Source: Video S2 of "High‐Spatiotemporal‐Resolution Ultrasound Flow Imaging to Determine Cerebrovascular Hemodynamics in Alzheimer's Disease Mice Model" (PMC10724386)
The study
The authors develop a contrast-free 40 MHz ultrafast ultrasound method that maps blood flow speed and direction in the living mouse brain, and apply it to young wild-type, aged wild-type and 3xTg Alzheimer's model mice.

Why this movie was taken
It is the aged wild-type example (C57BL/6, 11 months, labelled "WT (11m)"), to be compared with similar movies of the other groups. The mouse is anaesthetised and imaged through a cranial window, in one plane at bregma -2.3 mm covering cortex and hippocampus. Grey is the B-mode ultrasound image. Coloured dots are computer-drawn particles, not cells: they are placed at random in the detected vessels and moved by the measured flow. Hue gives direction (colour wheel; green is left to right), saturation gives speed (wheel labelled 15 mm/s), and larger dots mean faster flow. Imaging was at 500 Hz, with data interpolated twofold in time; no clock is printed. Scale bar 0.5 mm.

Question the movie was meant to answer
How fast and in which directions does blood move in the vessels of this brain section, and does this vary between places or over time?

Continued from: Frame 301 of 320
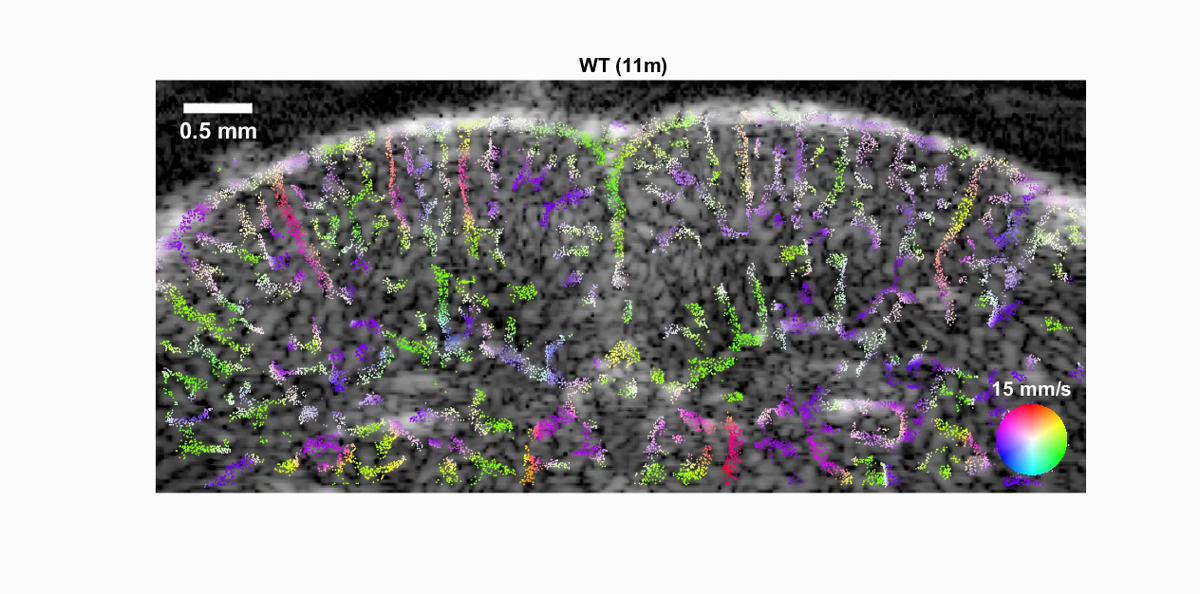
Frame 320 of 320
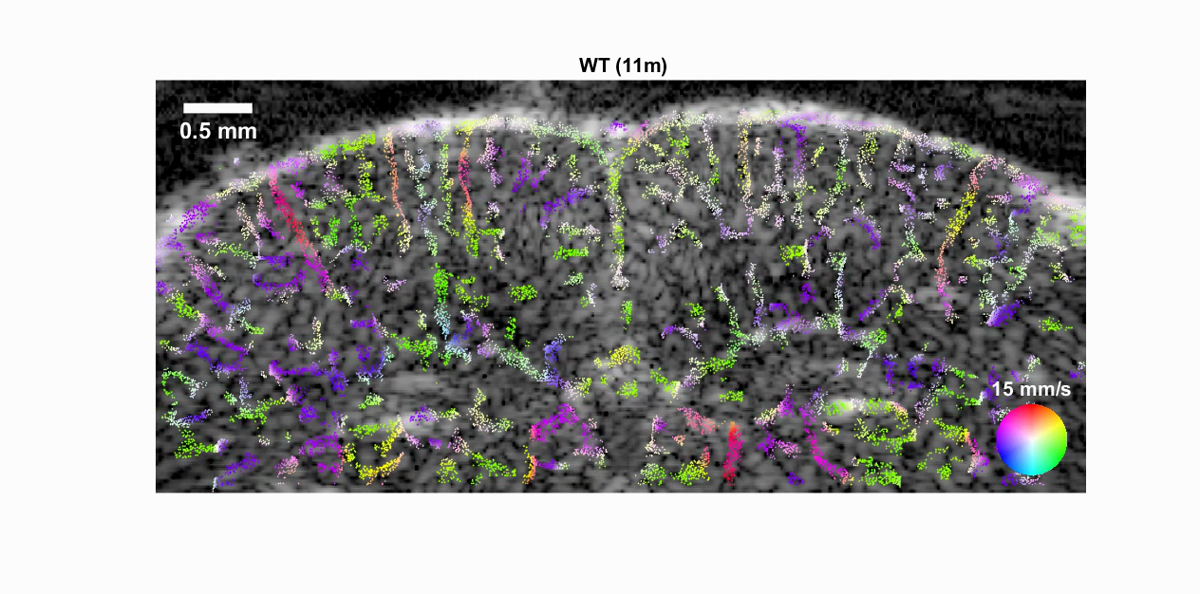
Sideways readings now turn outward on both sides, mainly below the cortex, while the first hemisphere's cortex reads still faster. In the first hemisphere, rightward flow along the lateral edge breaks up and leftward streams replace it step by step. In the second, a deep curved vessel passes from leftward through near neutral to up-and-rightward and rightward, leftward patches beside it fade, and the horizontal vessel loses most of its leftward flow while rightward flow medial to it pales.

Both sides also turned outward around frames 156 to 171, about 190 ms earlier, but similar opposition arises between arbitrary parts of this section, so a heartbeat link is not shown. The second hemisphere's cortical speed does not rise with the first, and upward flow in ascending vessels is nearly unchanged.

Throughout, the large venules drained toward the pia, a deep medial trunk stayed fast and upward, and the vertical vessels above the hippocampus kept a downward component, while sideways readings repeatedly swung to and fro, even in vertical vessels. Direction along the ultrasound beam therefore looks reliable; sideways reversals are doubtful. The clearest real change in speed was the shared rise and fall between about frames 70 and 200.

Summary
Pial vessels on the cortical surface feed descending arterioles, ascending venules return blood to the surface, and deeper vessels serve the hippocampus and tissue below. Moving red cells provide the flow signal, displayed by drawn particles. At the 1.25 ms per frame of the study's clocked companion movies, the movie spans about 400 ms, too brief to expect much vessel constriction or dilation.

The strong routes persisted: a large oblique vessel in each hemisphere, probably a venule, carried blood toward the pia, a deep medial trunk stayed fast and upward, and vertical vessels above the hippocampus kept a downward component. The main event in time was a shared rise and fall. Upward flow in cortical vessels was low for the first 75-85 ms, rose to more than twice that by about 150 ms, held until about 205 ms, and fell by about 250 ms to a level still above the start. Sideways readings meanwhile swung repeatedly, even in vertical vessels. Such swings of several mm/s are probably estimation error or overlap: tissue in the grey image moved only about 5 µm in the whole movie.

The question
The movie answers partly. It clearly shows differences between places: many cortical vessels read slow, while the large oblique vessels, some other cortical vessels and deep trunks read faster, with the deep medial trunk reaching about 10-12 mm/s (frames 1, 43, 139, 223, 320). Exact speeds cannot be read from particles, and in-plane flow underestimates vessels crossing the section. Direction along the ultrasound beam is reliable: it kept its sign in nearly every vessel and fluctuated by about 1 mm/s. The sideways component fluctuated by about 6 mm/s and often reversed, so headings in vertical vessels and reversals in horizontal ones are doubtful. In related ultrasound velocimetry, too, the beam-axis component comes straight from signal phase while the transverse ones must be separated from a mixed decorrelation signal (PMC11348193). Flow varied over time (low near frame 59, fast at 120-165, lower by 200), in both hemispheres. One rise and fall is no proof of a heartbeat rhythm, and the young wild-type movie also speeds up in its first 100 frames, so a processing start-up may contribute to the rise; its later fall is not shared by the other mice.

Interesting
First, the two large oblique vessels occupy similar lateral cortical positions and reach deep. They could be principal cortical venules, sparse large trunks that drain deep cortex and white matter in mice and whose deep branches decline with age (PMC12411274). I am fairly confident of the drainage, less of the territory. Two-photon imaging with an arterial label, or tracing in cleared brain, would test this.

Second, the fast phase may be one cardiac pulse. Anaesthetised mouse heartbeats last roughly 120-165 ms under isoflurane and about twice the awake period under ketamine-xylazine (from PMC12822393), and the fast phase fits that scale, yet no equal second rise follows. Breathing or processing could also produce it. Simultaneous ECG and recordings of several seconds would decide.

Third, downward flow peaked around 140 ms, while upward flow peaked around 205 ms. Arterial inflow may lead venous outflow, as expected if a pulse is delayed and damped through the microcirculation. Confidence is low, because few descending vessels are measured and they were mostly slow; ECG-gated averaging, repeat scans and comparison between ages would test it.

